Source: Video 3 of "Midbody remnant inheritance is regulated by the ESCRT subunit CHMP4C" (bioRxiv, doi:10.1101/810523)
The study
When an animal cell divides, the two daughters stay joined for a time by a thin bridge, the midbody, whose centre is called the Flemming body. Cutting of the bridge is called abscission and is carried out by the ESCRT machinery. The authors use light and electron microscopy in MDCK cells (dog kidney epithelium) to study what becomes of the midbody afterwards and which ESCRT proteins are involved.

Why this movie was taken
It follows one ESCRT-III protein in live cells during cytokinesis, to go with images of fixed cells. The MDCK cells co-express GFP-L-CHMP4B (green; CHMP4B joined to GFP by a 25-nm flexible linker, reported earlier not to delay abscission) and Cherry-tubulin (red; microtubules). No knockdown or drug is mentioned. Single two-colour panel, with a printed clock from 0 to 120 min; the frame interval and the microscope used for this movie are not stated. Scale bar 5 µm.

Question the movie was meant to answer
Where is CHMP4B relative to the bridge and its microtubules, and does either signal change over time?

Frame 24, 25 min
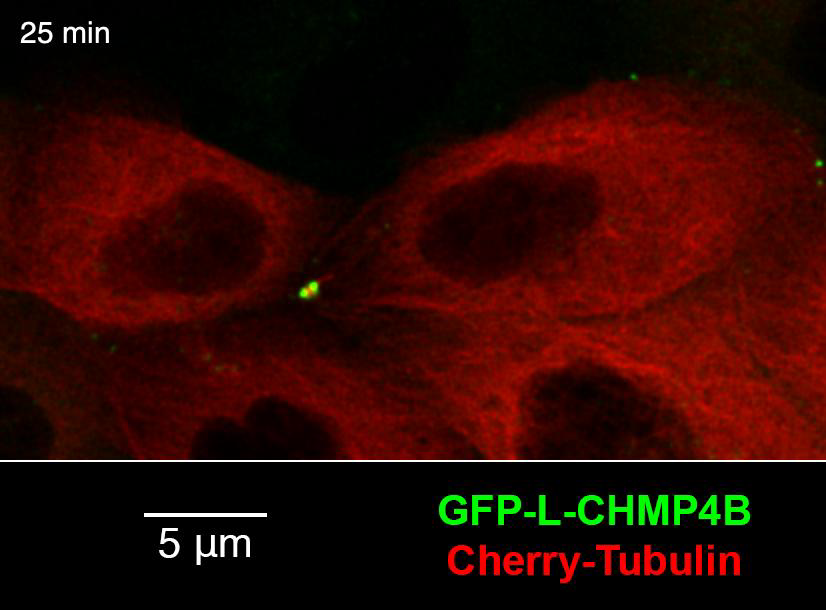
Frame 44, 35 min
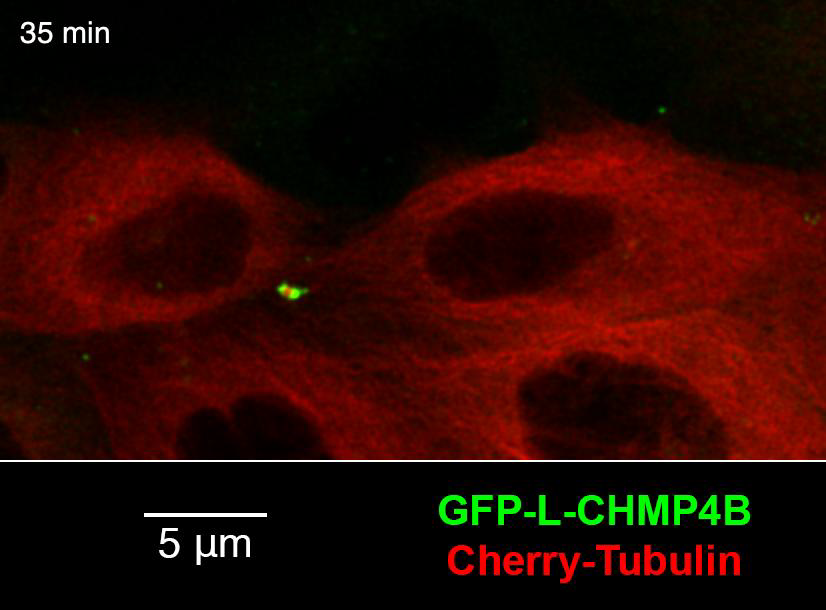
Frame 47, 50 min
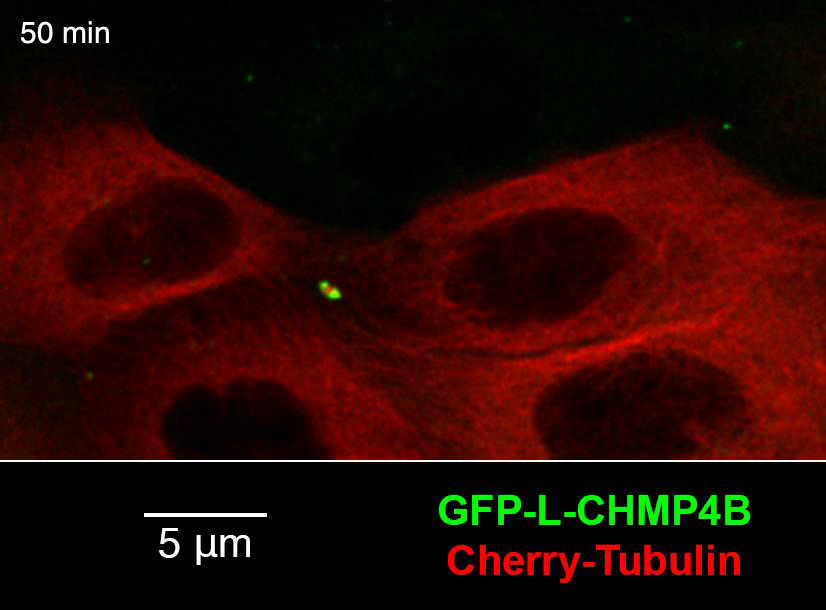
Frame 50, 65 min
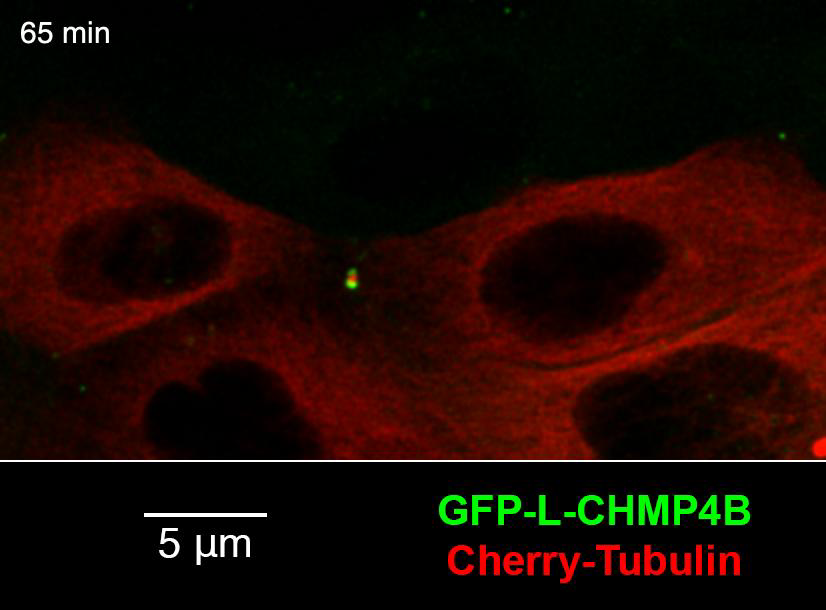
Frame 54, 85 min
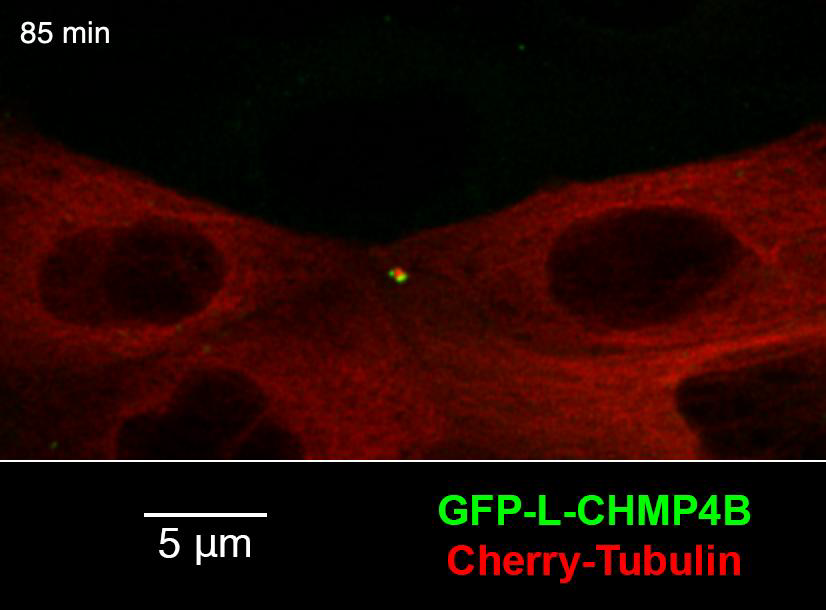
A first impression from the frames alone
ESCRT-III is retained mainly on the side opposite the first cut, for about 90 min. Seen: the bands are about equal at 15 min. After the left arm clears at 20 min and the right by 30 min, the band toward the right daughter is the brighter one to the end, while the pair turns through most orientations, including nearly perpendicular. A fixed imbalance through those turns argues against tilt or focus. Known: ESCRT-III is normally remodelled by VPS4 around abscission. Inference: the first-cut side disassembles its polymer, while the other side keeps a stable pool, perhaps at the neck of a membrane stalk to the right daughter. Such a pool could mark which daughter inherits the remnant or keep the neck closed without cutting it. The function is not shown, and this is one cell pair.

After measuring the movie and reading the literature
Division scar keeps cutting protein on one side
In the one dividing cell pair filmed, the leftover of the bridge keeps more of a membrane-cutting protein on the side opposite the first cut, a lopsided pattern that the authors' own video label, text and figures already report.

When two MDCK daughters separate, the bridge is cut on one side first and the remnant usually stays tied to a cell through what is left of the other arm. The first reader noticed that CHMP4B stays brighter on the side opposite the first cut. In this movie that is so, in one of one cell pair. The left arm loses its tubulin before the right, which clears by 30 min. From then on the right band is the brighter at 19 of 19 time points: 1.8-2.0 fold at 30-50 min and 2.4-3.7 fold at 55-115 min. A second split of the signal agrees, although dividing at the tubulin core instead reverses the order at 15, 20 and 55 min. The axis turns about 128 degrees in small steps, so the ends were probably not confused.

Two parts of the reasoning fail. First, turning in the image plane does not exclude tilt. In Video 6 the same end of a tethered remnant stays uppermost in 135 of 136 scored frames while it sweeps almost a full circle, and Fig S1B shows the cut end lifted in fixed cells. Here the imbalance grows as the bands draw together in projection, an association that weakens to -0.31 once time is allowed for, or -0.57 without the merged last point. Tilt may therefore exaggerate the difference. It is less likely to be the whole cause, because the ratio is near 2 when the bands are farthest apart and a tail extends right. Second, the pool is not stable: both sides lose about half or more of their signal between 45 and 60 min.

The best explanation is the authors' own, inferred for this cell. After the first cut, ESCRT-III forms a second pool on the remaining arm and persists at the membrane stalk. The movie ends with their label 'Inherited MBR with uneven ESCRT distribution'; the text defines the class, cites Video 3 and puts the extra pool on the stalk side. Figures 4, 5 and S4 show and count it. The Discussion derives the stalk from the uncleaved arm and proposes that CHMP4C delays its cutting. About a third of CHMP4B remnants are even, so the pattern is common, not universal.

Untested here: a stalk on the right, selective VPS4 action, and which daughter inherits. Brightness is not itself the stalk's marker: in Video 4 the two ends are about equal and the stalk pool is a small dot. HeLa remnants do not exchange CHMP4B, so passive persistence suffices. Only the per-side time course, from one remnant, is unreported.

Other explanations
1. Persistent tilt or focus: about 20% as main cause, likely a contributor. For: in Video 6, with ends followed by continuity, the same end is the higher one in 135 of 136 scored frames (138 in all) while the axis sweeps about 350 degrees, so turning in the plane does not exclude tilt. Fig S1B shows the cut end lifted after abscission in fixed MDCK cells. The ratio rises as lobes approach in projection: Spearman -0.54 to -0.56; controlling for time, -0.31 with all points and -0.57 without the merged 120-min point. Against: ratio is already 1.8-2.0 at 30-50 min, when separation is largest (13-15 px, about 0.55 µm) and the tail is visible. Whether the movie is one plane or a projection is not stated; a z-stack would be needed.
2. The upper-left dot is the second pool and the right arc the Flemming-body rims: about 10%. For: the dot lies farther from the tubulin core (mostly 7-8 px against 3-5) at 60-105 min, like the dot-type pool in Fig 4A and Video 4. Against: the early tail points right, and the left lobe is continuous with the original left band.
3. VPS4 disassembly only on the first-cut side: untested; both sides lose signal.
4. Label swap or clipping: unlikely (steps of 43 degrees or less; clipping tends to understate the ratio).

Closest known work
Nearest: source preprint 10.1101/810523 (opened): same movie, same one-sided pool; what is left is the per-side time course of one remnant. PMC7873843 (opened passages): review stating that the stalk derives from the uncleaved arm, contains ESCRT and is kept by CHMP4C; no kinetics. PMC10390626 (opened passages): in HeLa, CHMP4B-GFP in remnants shows no substantial recovery after bleaching (11 measurements); supports passive persistence but does not compare sides. PMC10445733 (opened passages): CHMP4B turnover at the midbody, not the remnant. PMC10908825 (opened passages): microtubule and membrane cuts are separate events in HeLa. PMC4901327 (search abstract only): helical spirals in late bridges.

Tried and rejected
My first test that one end of the Video 6 remnant stays higher was circular (the higher end was chosen in each frame). It was rerun with ends followed by continuity and held in 135 of 136 scored frames. Splitting Video 6 at its weak tubulin gave an unstable stalk/tip ratio (median 9.6, IQR 2-54); a centroid split gave 0.72-1.07 but is biased to equality; neither is used. Fits before 15 min not used. Green outside the remnant could not serve as a bleaching control, because the percentile measured includes the remnant. Simple bleaching does not predict a left/right difference or an abrupt fall.

